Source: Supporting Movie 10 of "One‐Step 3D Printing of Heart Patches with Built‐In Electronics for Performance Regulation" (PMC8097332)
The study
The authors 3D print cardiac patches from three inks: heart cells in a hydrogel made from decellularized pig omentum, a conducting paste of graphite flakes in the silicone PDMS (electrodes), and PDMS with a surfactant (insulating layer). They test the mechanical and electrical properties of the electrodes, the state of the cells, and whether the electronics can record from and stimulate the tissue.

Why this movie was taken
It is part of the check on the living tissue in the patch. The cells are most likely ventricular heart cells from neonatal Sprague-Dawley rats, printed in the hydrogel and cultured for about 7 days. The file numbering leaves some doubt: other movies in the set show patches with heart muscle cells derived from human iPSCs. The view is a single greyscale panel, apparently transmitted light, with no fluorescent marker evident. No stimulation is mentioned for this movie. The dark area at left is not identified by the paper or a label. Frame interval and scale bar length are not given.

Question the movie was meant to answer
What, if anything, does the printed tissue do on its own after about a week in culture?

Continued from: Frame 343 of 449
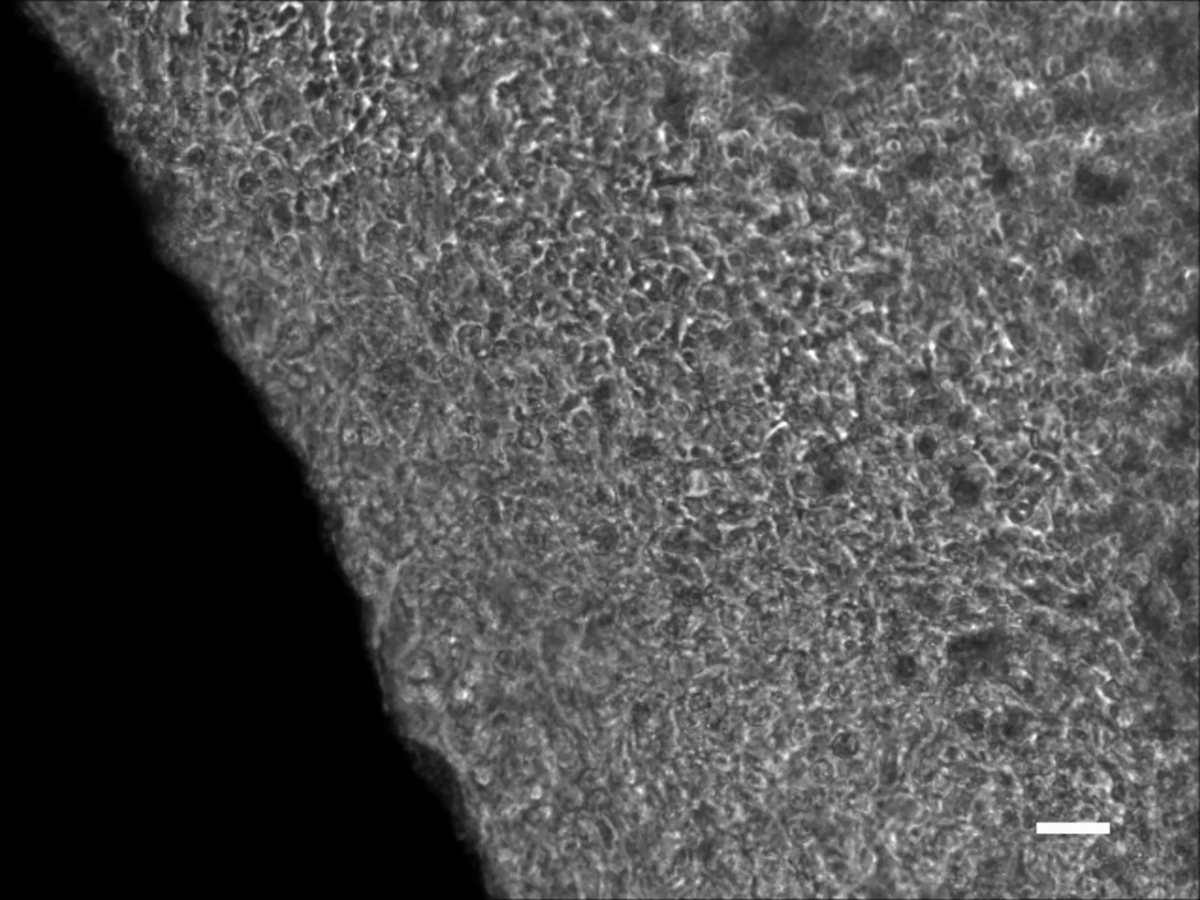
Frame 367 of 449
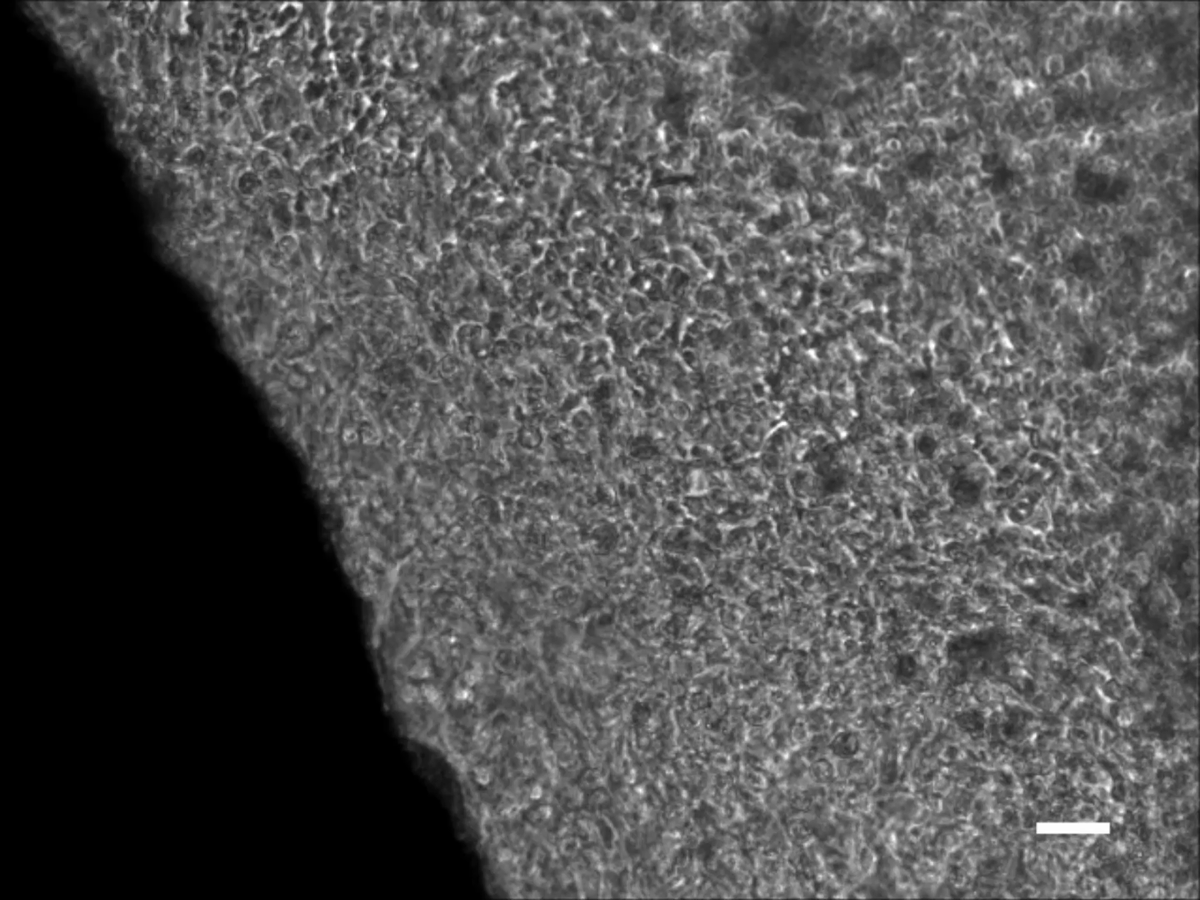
The tissue rests through almost the whole interval and begins to move only in its last frame. Until about frame 366 the dark clumps, the angular cell outline and the bright-bordered cells keep their spacing. At frame 367 the cells far from the opaque edge are already being drawn roughly parallel to it, while cells near the edge have moved much less.

That is how the earlier beats began, so an eleventh is probably starting. The resting myocytes here are being stretched slightly before they shorten. In the heart, stretch before shortening increases the force a myocyte can produce; whether such a small stretch matters in this gel is a guess. The pause before this beat is among the longer ones, in keeping with a rhythm whose timing varies while its pattern stays constant.

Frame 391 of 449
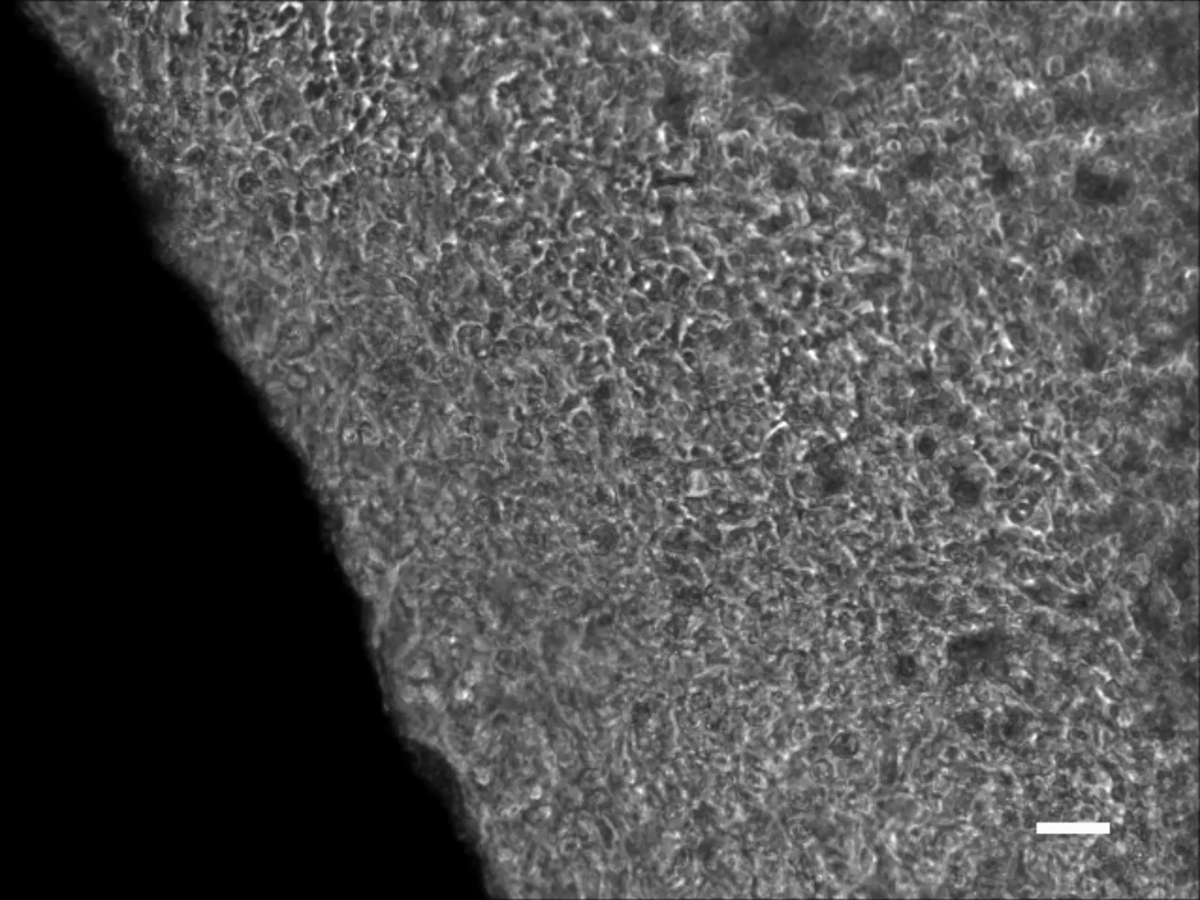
The tissue contracts for the eleventh time, peaking near frame 370 about 37 frames after the tenth, relaxes by about frame 376, and rests for the remainder of the interval.

The map of movement is almost identical to every earlier beat: the greatest travel lies just inside the strip beside the opaque edge, least travel lies against the edge, and the deep field moves as a sheet. Such reproducibility means the pattern is set by structure, such as where contractile myocytes lie, how they are linked, and how stiff or anchored the gel is. A wandering wavefront would be expected to shift it. Fibroblast-rich or matrix-rich patches could be among the passive regions, but transmitted light cannot identify them. Between beats no cell group moves on its own.

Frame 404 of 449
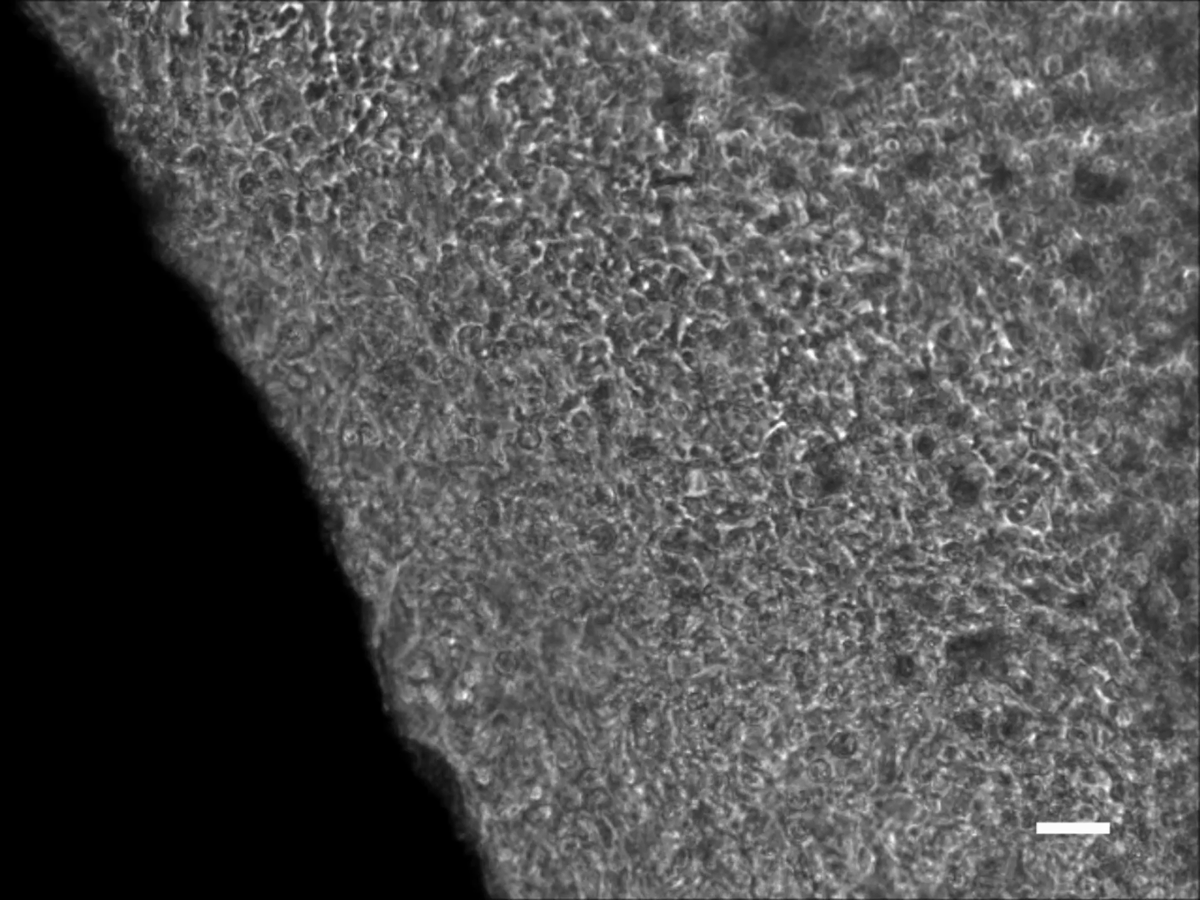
The tissue rests until about frame 401 and then starts its twelfth beat. The cells far from the opaque edge are drawn parallel to it at frames 402 and 403, and by frame 404 the field has turned and is moving toward the edge at about three-fifths of a full contraction. The softer look of some cells at the end is this movement, not a change of focus: other cells stay equally sharp and the opaque edge stays put.

The transition from stretched to contracting takes only about one frame across the field. Gap-junction coupling would make such close timing easy, since excitation in a related printed omentum-gel patch spread faster than 10 cm per second (PMC6548966). No speed can be taken from this movie, and the delay between the outside pull and the local contraction may be partly mechanical.

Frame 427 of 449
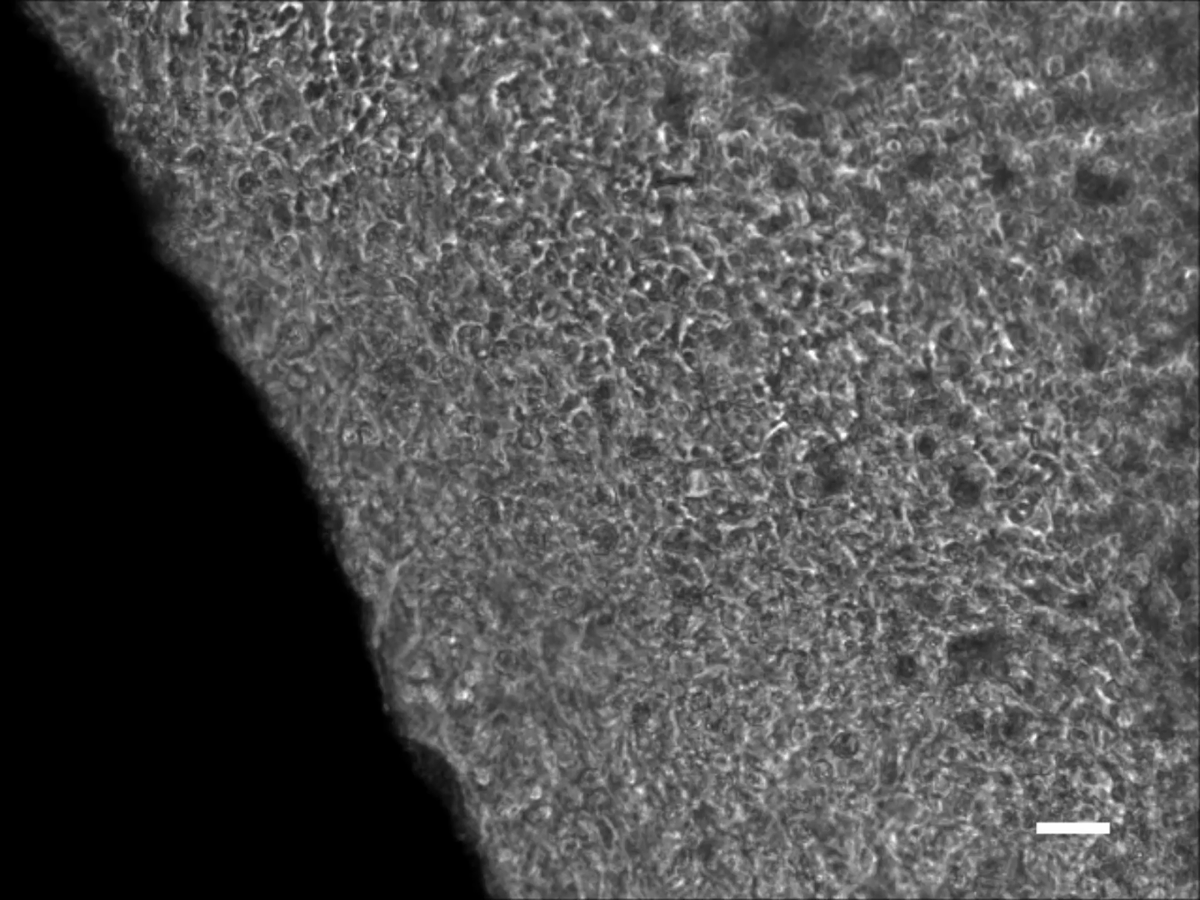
The tissue completes its twelfth beat, peaking near frame 406, relaxes by about frame 412, and rests to the end of the interval with its cells in the same places as before.

Cells close to the opaque edge move differently from those deep in the field. They slide mainly along the edge, opposite to the first tug, and those in contact with it hardly move at all, while the deep cells move toward it. That gradient suggests the tissue is anchored at the border, so contraction there turns into sliding and local squeezing. If the opaque region is a printed electrode, such anchoring would keep it in contact with beating muscle, but nothing in the movie identifies it. The beat has its usual strength, so no rundown is seen this late in the recording.

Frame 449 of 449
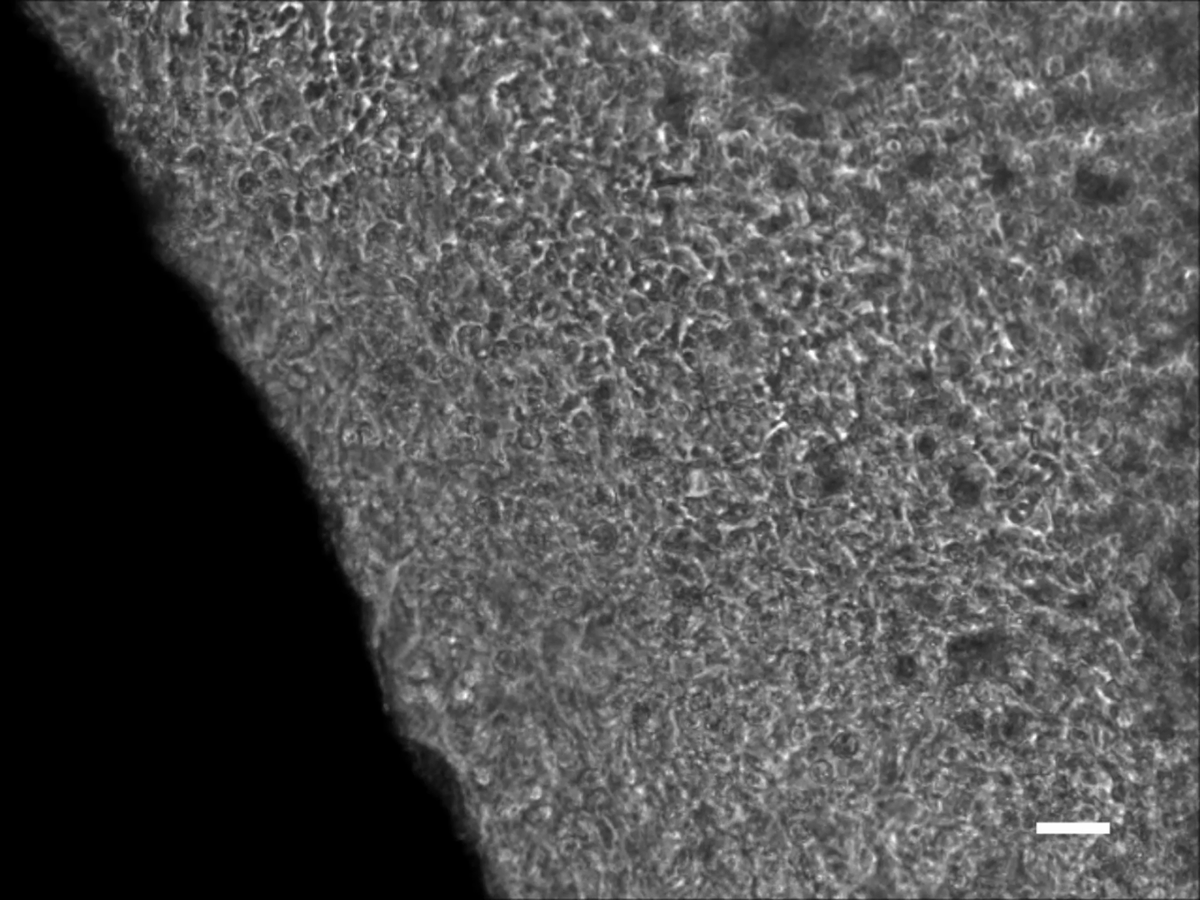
The tissue ends the recording with a thirteenth beat. It rests until about frame 438, is tugged parallel to the opaque edge, swings toward the edge with a peak near frame 443, and by frame 449 is almost fully relaxed.

Across the recording, then, the printed tissue contracts 13 times, every 30 to 37 frames, with the same two-step pattern and nearly the same strength each time, and comes to rest in between. No beat is dropped and none is weak, so the myocytes sustain excitation, calcium cycling and relaxation without visible fatigue. The shared movement shows tissue that acts as a unit in this field. The origin of the beat, probably outside the view, and the frame interval remain unknown, and no stimulus is mentioned, so the contraction is most likely spontaneous but the images alone do not prove it.

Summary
The printed tissue beats. It contracts 13 times, with peaks near frames 29, 60, 93, 129, 164, 200, 236, 266, 297, 333, 370, 406 and 443, and rests completely between beats. A faint recoil in the first few frames is probably the end of an earlier beat.

Each beat has two steps. First, cells far from the opaque edge are tugged roughly parallel to it, while cells near the edge move less. Two to four frames later the whole cell-filled field swings toward the edge within about three frames, then returns over about five. Typical cells move less than a tenth of their width. Cells beside the opaque edge slide along it, the edge itself does not move measurably, and the strip of tissue next to it is squeezed by roughly one to two per cent. Beat size varies by only a few per cent.

The sequence fits cardiac physiology known from other work: spontaneous depolarization lets calcium in, myofilaments shorten, then calcium removal and elastic recoil restore the tissue. The resting cells shift slightly and almost uniformly over the recording, without lasting compaction.

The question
After about a week, the tissue contracts repeatedly and as a unit across this field, apparently without stimulation. The unmoving opaque edge, the different directions of movement in different regions and the unchanged sharpness rule out a stage knock or focus change as the cause. Intervals of 30 to 37 frames argue against a looped clip or fixed-rate pacing, although only the absence of any mention of stimulation supports "spontaneous".

The movie does not give the rate in beats per minute, the force, the cell type or the electrical origin of the beat.

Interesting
First, the rhythm is regular but not fixed: intervals vary by about 7% around a mean near 34 frames, with pairs of short cycles among runs of longer ones. Unpaced cultures of mouse ventricular cells also vary from beat to beat, and their site of origin switches (PMC9541716). I am sure of the variation, not its cause. Voltage or calcium imaging of the whole patch at a known frame rate, with isoproterenol or a pacemaker-current blocker, would test it.

Second, the early tug, strongest far from the opaque edge, suggests that contraction starts outside the view and that this field is stretched before it shortens. The order of movement is clear; its electrical meaning is a guess, because in iPSC-derived sheets contraction did not necessarily follow the order of excitation (PMC7511828). Simultaneous voltage and motion mapping over a wider view would decide.

Third, the movement map is nearly identical on every beat, with squeezing concentrated beside the fixed edge. This could reflect where the myocytes lie, anchoring at the border, or passive regions rich in fibroblasts or matrix. Troponin and vimentin staining of the same field, and repeating the recording after the border is cut free, would separate these.

Fourth, contraction is faster than recovery. Slow calcium removal or viscous gel recoil could each explain this. Calcium and motion recording with partial SERCA inhibition, and in gels of different stiffness, would distinguish them.

